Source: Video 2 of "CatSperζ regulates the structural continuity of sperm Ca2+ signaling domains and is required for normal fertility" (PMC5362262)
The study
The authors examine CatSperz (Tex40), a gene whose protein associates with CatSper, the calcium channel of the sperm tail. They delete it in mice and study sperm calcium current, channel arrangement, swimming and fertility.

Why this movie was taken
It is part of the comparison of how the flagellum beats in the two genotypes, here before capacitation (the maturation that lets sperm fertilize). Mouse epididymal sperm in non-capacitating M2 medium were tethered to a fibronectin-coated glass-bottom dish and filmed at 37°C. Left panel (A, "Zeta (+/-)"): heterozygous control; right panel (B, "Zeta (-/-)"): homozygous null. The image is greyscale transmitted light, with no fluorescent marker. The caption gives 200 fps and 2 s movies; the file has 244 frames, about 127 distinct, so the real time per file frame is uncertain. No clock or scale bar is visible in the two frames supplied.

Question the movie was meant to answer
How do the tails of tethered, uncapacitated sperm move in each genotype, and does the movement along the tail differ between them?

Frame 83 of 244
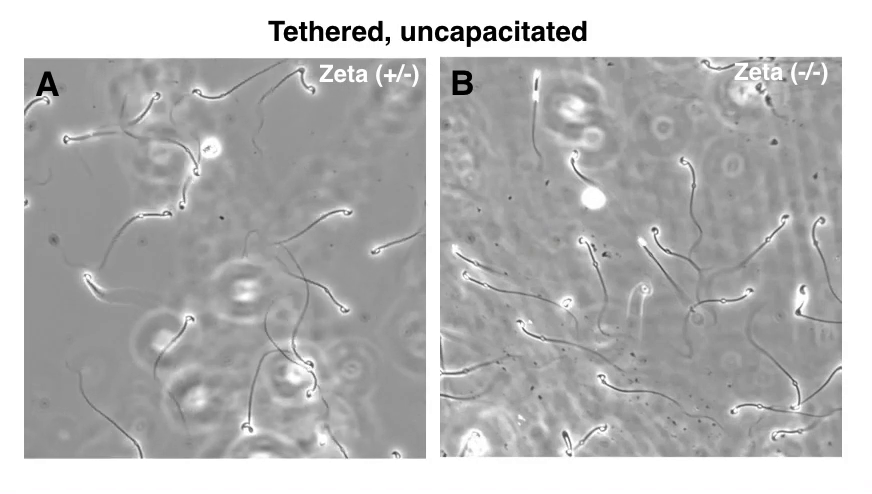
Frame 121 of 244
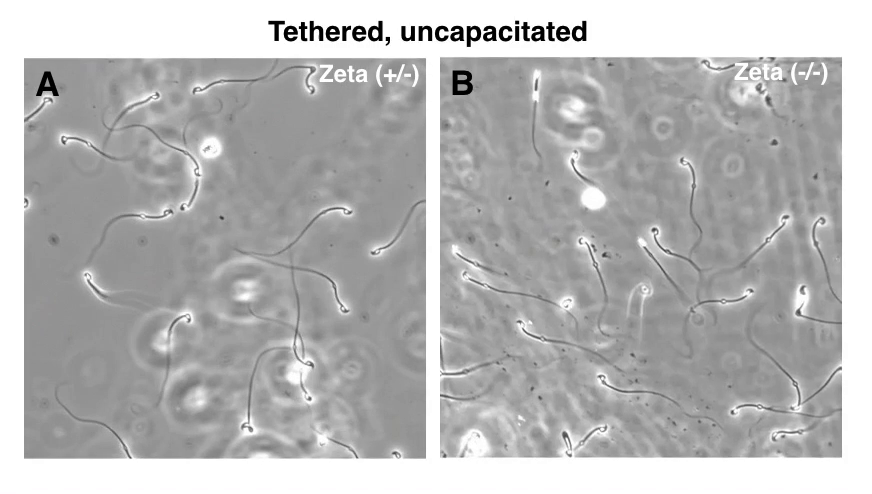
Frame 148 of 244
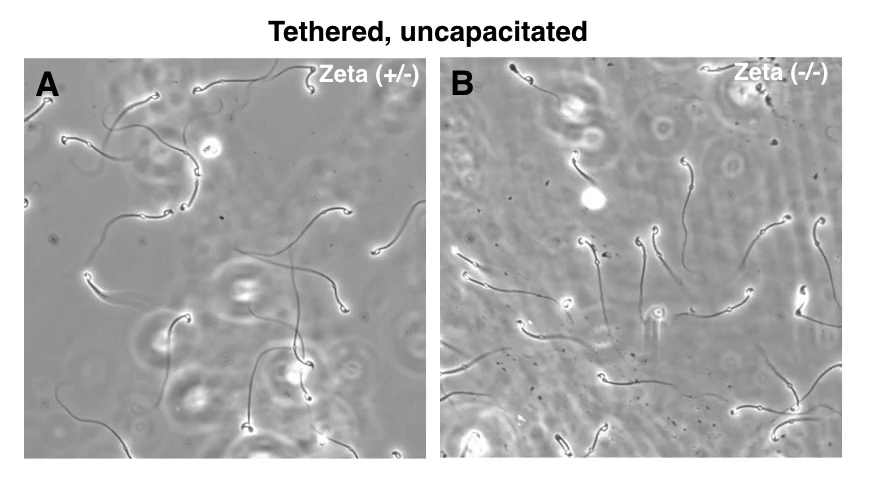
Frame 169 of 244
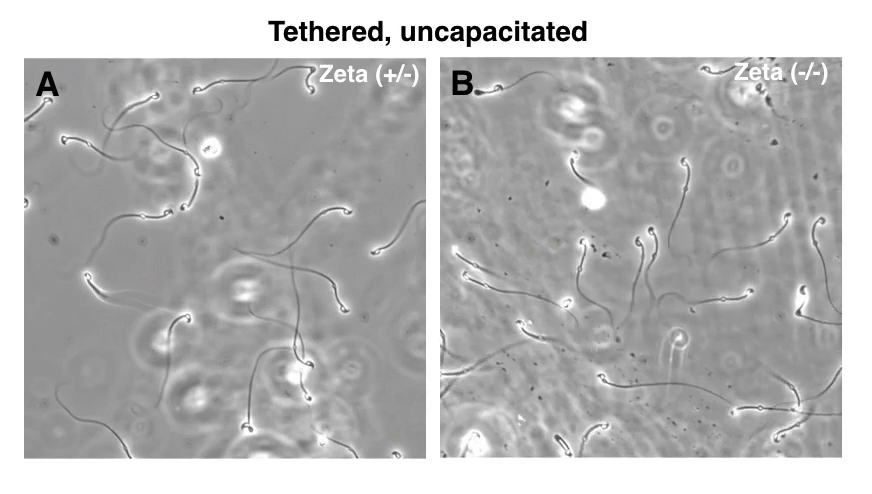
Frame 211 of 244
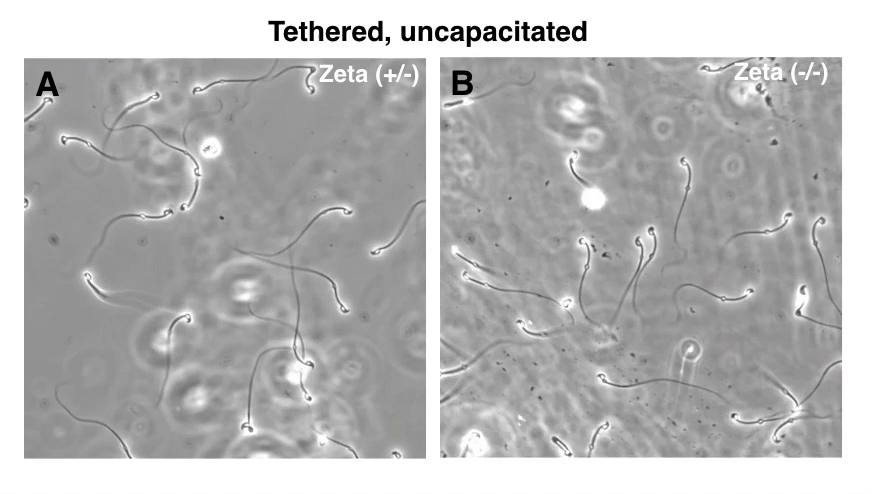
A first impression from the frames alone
In several nulls bending seems to start beyond the droplet while the head-to-droplet stretch tilts as a unit. Seen: across frames 124-179 the tail beyond the droplet goes from S to straight to hook in several nulls, while the stretch between head and droplet mostly tilts and keeps its curvature. Controls at frames 35-90 more often reverse the midpiece. The earlier tracing gave a typical proximal variation of 13 degrees in controls and 7 in nulls, with wide overlap. Known: the droplet usually sits near the midpiece-principal piece junction, and CatSper lies only in the principal piece. Inference: a channel defect in the principal piece may change the mechanics or activity of a neighbouring compartment that lacks the channel, even before capacitation. Adhesion of the proximal tail is a live alternative.

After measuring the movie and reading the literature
Many mutant sperm keep a stiff midpiece
In this movie 9 of 11 traced mutant sperm, but only 1 of 10 controls, barely flex the part of the tail next to the head, and in 5 of the 11 that part swings as one piece; the source paper already reports this stiffness from the same movie.

The reader saw null sperm whose head-to-droplet stretch tilts as one piece while the tail beyond it bends. I traced 10 control and 11 null tethered sperm through the 60 or so frames in which each panel moves. The part of the claim that bending starts beyond the droplet cannot be tested, because the file keeps only a fraction of the recorded frames (inference). The cause cannot be tested either.

What is seen: midpiece flexing in 9 of 11 nulls lies below that of all nine flexing controls. One control of ten is equally stiff, and two nulls, including the one I take to be the reader's left-hand droplet cell, flex and reverse like controls. Three of the nine stiff nulls barely move anywhere and say little. In five of 11 the midpiece swings about the head with less curvature change per unit of swing than in any control, which glue along the midpiece would not allow. Seven of 11 keep a bend of one sign, whereas seven of nine flexing controls often reverse it.

The evidence has weak points. Before removing slow drift, rolling and trace jumps, midpiece flexing differs at p=0.023 but tilt, the midpiece-to-principal-piece ratio, and midpiece flexing without stuck nulls give only p=0.09. The proximal principal piece is reduced too (p=0.04 over all nulls); only n2 and n7 clearly combine a stiff midpiece with a principal piece in the control range. There is one field per genotype. In Video 3, four swinging nulls flex less than two free controls, but one is close to a control and two stuck controls are just as stiff.

The finding is the paper's own: its abstract, Results and Fig. 2F describe proximal rigidity and an anti-hook bend from this movie, and its model draws a rigid midpiece. The authors compare it with the inflexible midpiece of calcineurin mutants, which later work ties to SPATA33 at the mitochondria. So the idea that a principal-piece channel affects its neighbour is already in print; this movie shows the movement, not the reason.

What remains is small: two nulls that flex normally, and two that seem stiff only as far as the droplet. Blind curvature tracing at full frame rate in several animals, with the annulus labelled and stuck cells excluded beforehand, would decide whether that boundary is real.

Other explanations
1. Midpiece adhesion to glass. For: n6, n8, n11 move little anywhere; stuck controls C3 and C4 in Video 3 look equally stiff. Against: n2, n4, n7, n9, n10 swing at the base (SD 5.6-10 deg) with less curvature change than any control per unit of swing, and V3 N4 sweeps 103 deg. About 10% in those five cells; open in n3, n6, n8, n11.

2. Different tether: a freely pivoting head carries little bending moment at the neck. For: more swing per unit of bend in nulls. Against: controls swing more (base SD 12.9 vs 8.8 deg) and still bend; six nulls (n2, n4, n6, n7, n9, n10) hold a non-zero standing bend. Head orientation was not measured. About 15%.

3. Droplet or immaturity. For: most nulls show droplets and several controls do not. Against: droplet-bearing c1 and c4 bend strongly (SD 22, 17 deg), as does n5 with a droplet. Droplets were not counted blind. About 10%.

4. Beat plane or rolling. n3 and n11 roll and inflate the raw null variation. An edge-on beat could lower apparent bend. Under 10%.

5. Tracing artefact. The same tracer gives large bends in 9 controls and in n1 and n5. Under 5%.

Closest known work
Nearest: PMC5362262, the source (opened): same movie, same proximal stiffness and fixed bend. Left as new: only the per-cell counts, the two flexible nulls, and 2 of 11 cells with a stiff midpiece and a PP in the control range.
PMC8536318, SPATA33 (opened at passages): inflexible midpiece, phenocopying Ppp3cc and Ppp3r2 knockouts; a different gene, linked to mitochondrial calcineurin.
PMC12218091, CCDC112 (opened at passages): stiff midpiece in the knockout, and 22% of wild-type midpieces classed stiff, in line with one stiff control here.
PMC12638846, ARMH2 (opened at passages): CATSPERζ undetectable, small beat amplitude; no midpiece rigidity in the passages read.
PMC10879342 (opened at passages): CatSper1-null motility assay; no midpiece result found.
Smith 2013 and Miyata 2015: not opened, known through the papers above.

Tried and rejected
Order and frequency of bending: sampling too coarse. Raw SD for n3 and n11: trace jump and rolling, replaced by steady segments; the raw results, three of them at p=0.09, are reported. My first wording, that the principal piece is spared in 8 of 11 nulls, was dropped: those 8 were selected by principal-piece motion, and only 4 of 11 reach the control range. c3, n12, n13, n15: mistraced or blocked. Video 3: N3 and N8 failed; parts of C1, C2, N2 cut. Videos 5, 7, 10 not measured.

